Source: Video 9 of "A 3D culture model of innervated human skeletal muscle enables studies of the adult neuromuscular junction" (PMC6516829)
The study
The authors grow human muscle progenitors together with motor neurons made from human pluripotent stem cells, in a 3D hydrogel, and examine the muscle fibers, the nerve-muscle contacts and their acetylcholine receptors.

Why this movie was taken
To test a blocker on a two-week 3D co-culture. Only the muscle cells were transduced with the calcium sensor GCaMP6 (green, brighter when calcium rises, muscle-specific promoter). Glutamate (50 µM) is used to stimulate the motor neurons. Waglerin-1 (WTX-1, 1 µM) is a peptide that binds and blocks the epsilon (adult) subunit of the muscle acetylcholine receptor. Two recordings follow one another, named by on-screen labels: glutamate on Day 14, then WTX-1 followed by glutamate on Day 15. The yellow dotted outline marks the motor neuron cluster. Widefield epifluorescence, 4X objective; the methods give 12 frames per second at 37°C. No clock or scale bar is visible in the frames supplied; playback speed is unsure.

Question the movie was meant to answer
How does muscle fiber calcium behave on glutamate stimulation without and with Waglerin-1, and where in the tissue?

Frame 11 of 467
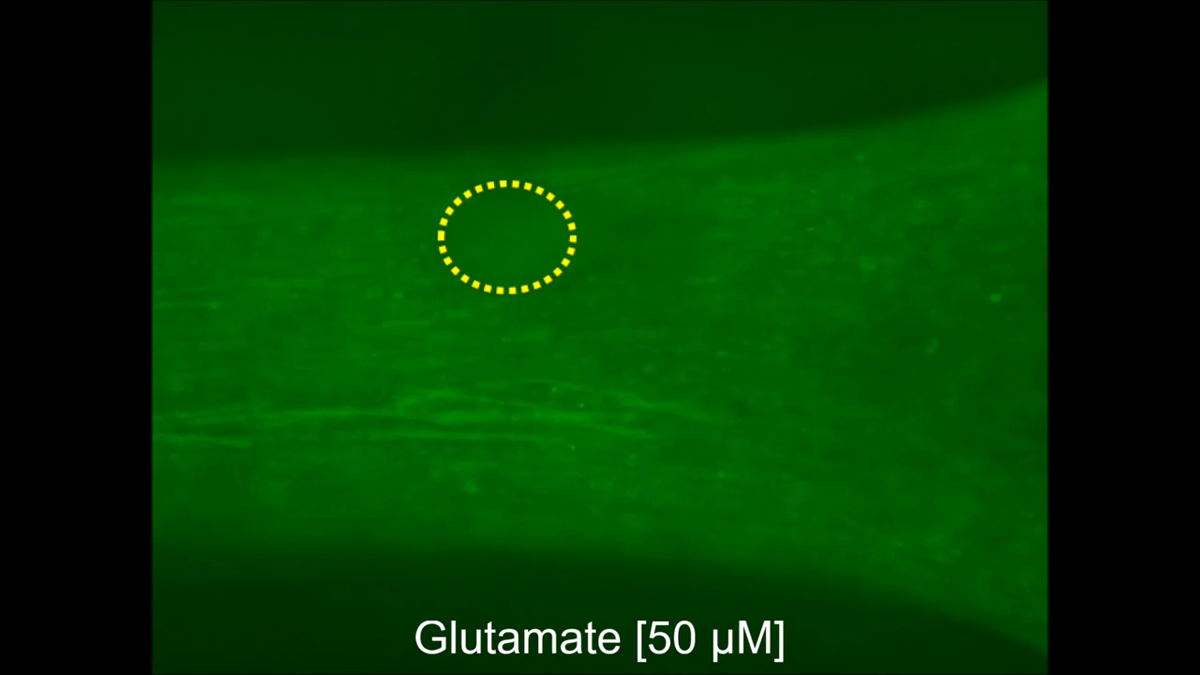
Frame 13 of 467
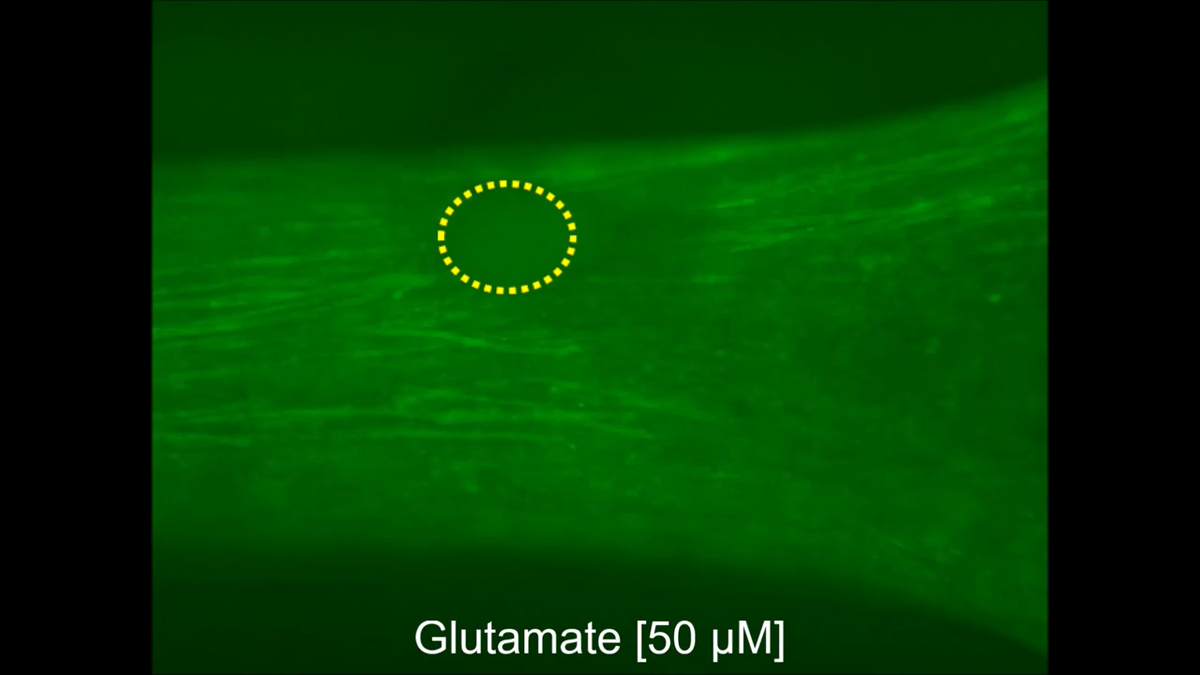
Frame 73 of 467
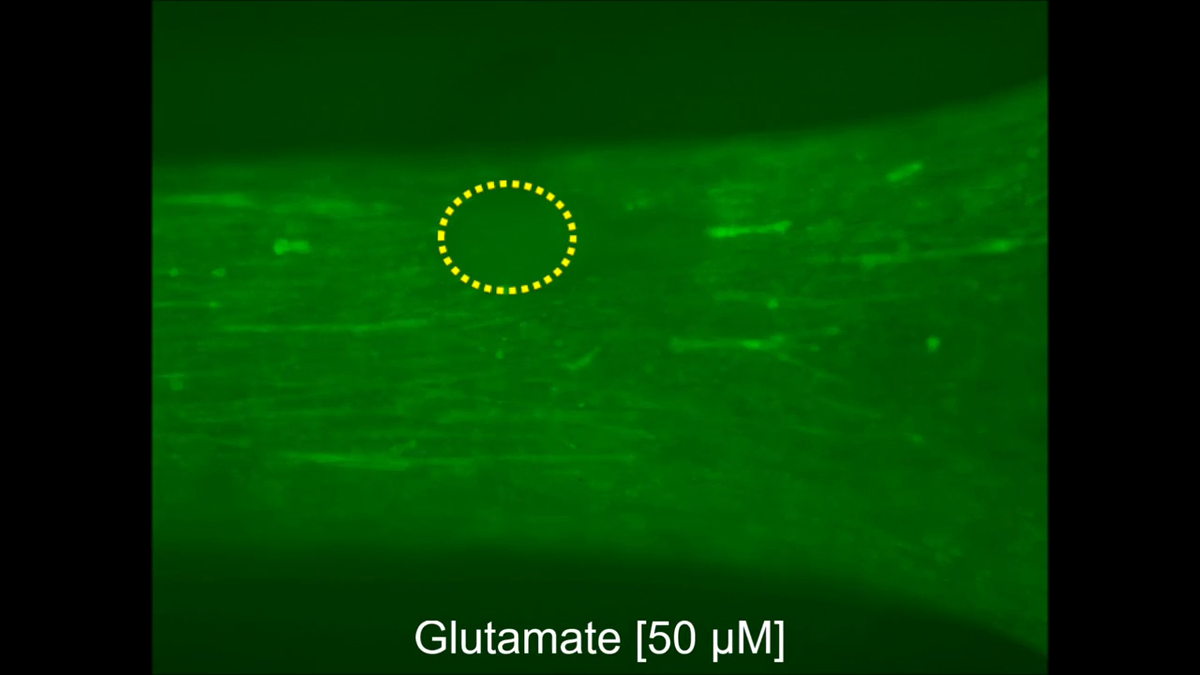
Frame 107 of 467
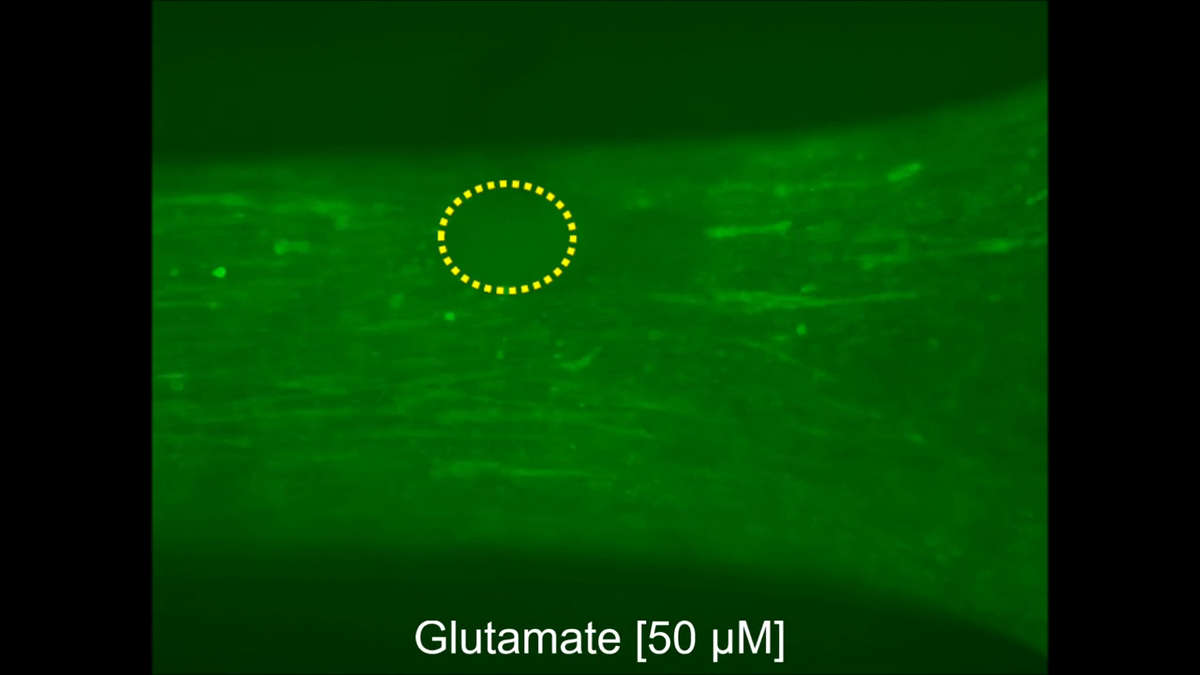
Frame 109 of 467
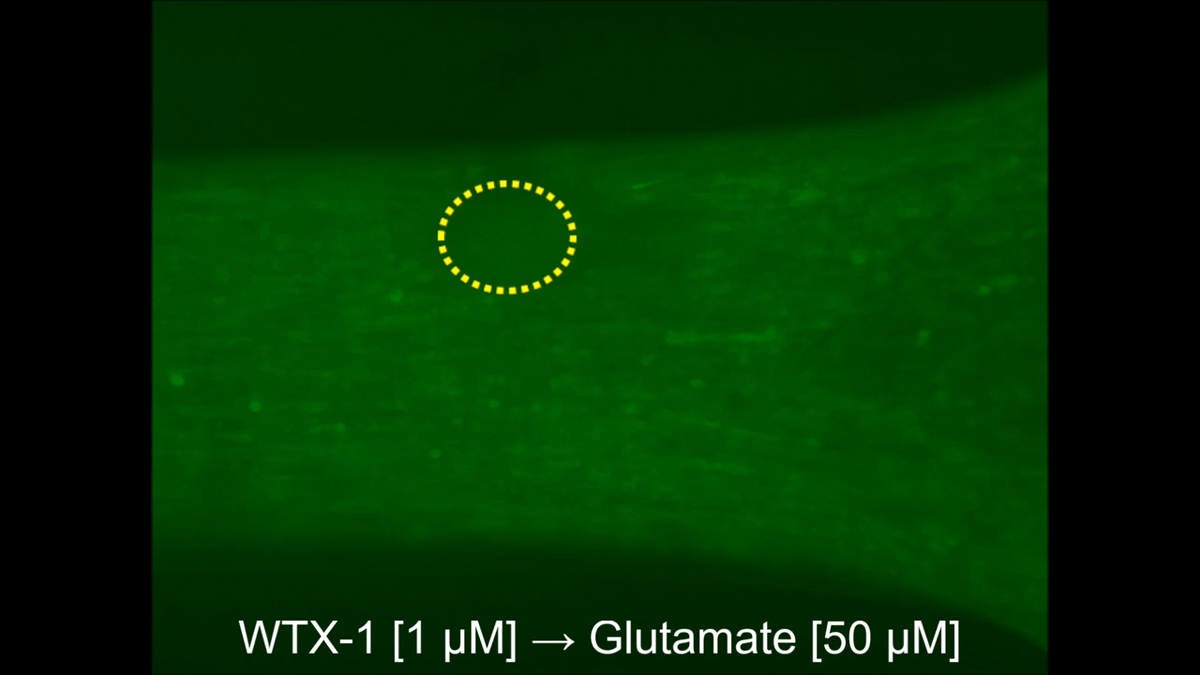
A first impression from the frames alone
The same cells join late, at a similar delay after the presumed solution step, with and without Waglerin-1. Seen: on Day 14 the field-wide step is near frame 7, and both cells fire near 40, 67 and 94 to 97. On Day 15 the step is near 159; the short fiber starts near 199 and the narrow-end cell near 209, and both then repeat. The delay is about 33 frames on Day 14 and 40 to 50 on Day 15, whereas the fast shared rise takes about 6 frames on Day 14 and is largely missing on Day 15. Inference: a second, slow response may exist that needs little or no epsilon receptor. It could use fetal gamma receptors, slow diffusion of glutamate, a direct effect of glutamate or fresh solution on muscle, or intrinsic pacing released by the addition. The blocker would then separate a fast synaptic component from a slow one within one tissue. Two cells, two days and an inferred addition time limit confidence.

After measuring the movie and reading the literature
Two late-starting muscle cells, with and without toxin
Two muscle cells really do begin rhythmic calcium flashes well after the apparent solution addition on both days, one of them with the toxin present, but across the other matched cells the delay on one day does not predict the delay on the next, so a separate slow toxin-resistant response is not shown.

The tests that would settle the cause could not be run: there is no logged addition time, no Waglerin with vehicle, and no d-tubocurarine in this tissue. What follows rests on one tissue.

The two cells are real. After aligning activity maps, the short fiber fires at 37, 67 and 94-97 on Day 14 and from 197 on Day 15; the narrow-end cell fires at 40, 67 and 94, and from 209. Both (2 of 2) are flat for the 50 frames before the Day-15 step at 159, then repeat to the end with undiminished displayed amplitude under Waglerin-1.

A shared, reproducible delay is not shown. Day 14 opens with one image held for six frames, and its step at 7 is larger above the tissue than in it, so zero time is uncertain. Image repetition differs between days; delays of 30-33 and 38-50 file frames are about 10-11 and 16-21 distinct images. Over 35 matched traces silent before the Day-15 step, one day's delay does not predict the other's (Spearman 0.05, p = 0.77), and first onsets form a continuum on both days. In fairness, 5 of 13 late Day-14 traces fall at 33-55 on Day 15 against about 20% in the background, so a weak tendency remains possible.

The other movies bear on it indirectly. In Video 12, without Waglerin, many fibers join well after the step and repeat every 30-40 file frames, so late joining is not peculiar to blocked tissue. Saline in Video 6 recruits fibers early (19 within 30 frames) but not late beyond baseline, which counts against plain disturbance as the cause. Muscle alone has a cell pacing before and after glutamate but no field response. BOTOX and d-tubocurarine greatly reduce activity in Video 7, with one residual rhythmic site.

My preferred account is scattered recruitment of fibers that then repeat at their own rate, some needing little epsilon receptor. One prediction failed: delay does not track a cell's own interval over 42 repeaters (Spearman -0.22, p = 0.16). Intrinsic pacing and a gamma-receptor component both remain open for these two cells.

The source paper already reports Waglerin-refractory fibers and incomplete receptor switching (Figure 4C), and its projection-and-subtraction analysis discards timing. Related work knows glutamate-raised, cholinergic rhythmic contraction, firing through fetal receptors and spontaneous bursts in myotube cultures. Only the timing of two cells is left as new, and it is a minor instance of known behaviour.

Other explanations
A. Discrete slow synaptic component through gamma receptors, separated by WTX from a fast epsilon one (about 15%). For: the bright shared fiber response of Day 14 (frames 8-13) is reduced to a few edge fibers on Day 15 while 2 of 2 cells keep amplitude; 5 of 13 late traces fall near the same delay. Against: no gap in onsets on either day, no cross-day correlation (35 traces), and by count the fast onsets differ only modestly (within 20 frames: 23 of 69 on Day 14, 15 of 79 on Day 15).
B. Intrinsic muscle pacing, with no receptor needed (about 20%). For: in muscle alone, one site (184,471) fires every 34-39 frames before and after glutamate; one residual rhythmic site under d-tubocurarine (605, 659, 699, 739). Against: the two cells were silent for 50 frames before the Day-15 step; distinct active traces per 100 frames in Video 7 fall from 75 to 13 (BOTOX) and 5.6 (d-tubocurarine), a check. That is one other tissue, its glutamate segment includes frames before glutamate, and contraction movement inflates the 75.
C. Response to fresh solution or disturbance (about 6%). For: Video 6 saline, 19 distinct traces first fire within 30 frames after frame 181, as many as in the whole 180 frames before. Against: beyond 30 frames only 10 of 29 first onsets remain, no more than the earlier rate; so saline supports early, not late, recruitment.
D. Direct glutamate action on muscle (about 4%). For: reported in human cultured muscle cells (PMC12739552). Against: muscle-only Video 3, 7 distinct traces first fire in 161 frames after versus 17 in 125 before; two of the 7 do have delays of 30 and 33.
E. Slow diffusion of glutamate (about 5%). Onset was not mapped in space; cell order is not preserved between days.
F. Artefact: rejected for the existence of the cells, not for the Day-14 zero time.

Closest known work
Nearest: PMC6516829 (source, opened): same tissue, WTX-refractory fibers and incomplete receptor switch already stated. What is left as new is only the onset timing and rhythm of 2 such cells. PMC7599749 (opened, passages): human muscle with rat spinal explant; glutamate raises spontaneous contraction frequency, bungarotoxin and tubocurarine stop it; no WTX, no onset delay. PMC7506097 (opened, passages): review; fetal-type endplate currents trigger spontaneous contractions in neonatal rat muscle; no calcium timing. PMC5095645 (opened, passages): rat myotube cultures show spontaneous bursts. PMC12739552 (opened, passages): human myoblasts/myotubes respond to glutamate; different stage and read-out. PMC4337710 (abstract only): human myobundles contract spontaneously. Six searches found no paper with per-fiber onset delays with and without Waglerin; that is a limited search.

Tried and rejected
Whole-frame registration locked on the static yellow outline; replaced by matching activity maps, so the zero drift within days in a check is also influenced by the overlay. Site counts in a check split single fibers; a check used distinct onset lists. A check's Video 6 counts include cuts near 400 and 757; a check stops before 395. My first reading that saline recruits late cells was withdrawn: late onsets there are at baseline rate. The oscillator idea (delay equals own period) failed over 42 repeaters. Video 10 is saturated. Bleaching may lower the Day-15 mean but cannot make repeated abrupt rises. Real seconds not assigned: playback rate unknown.

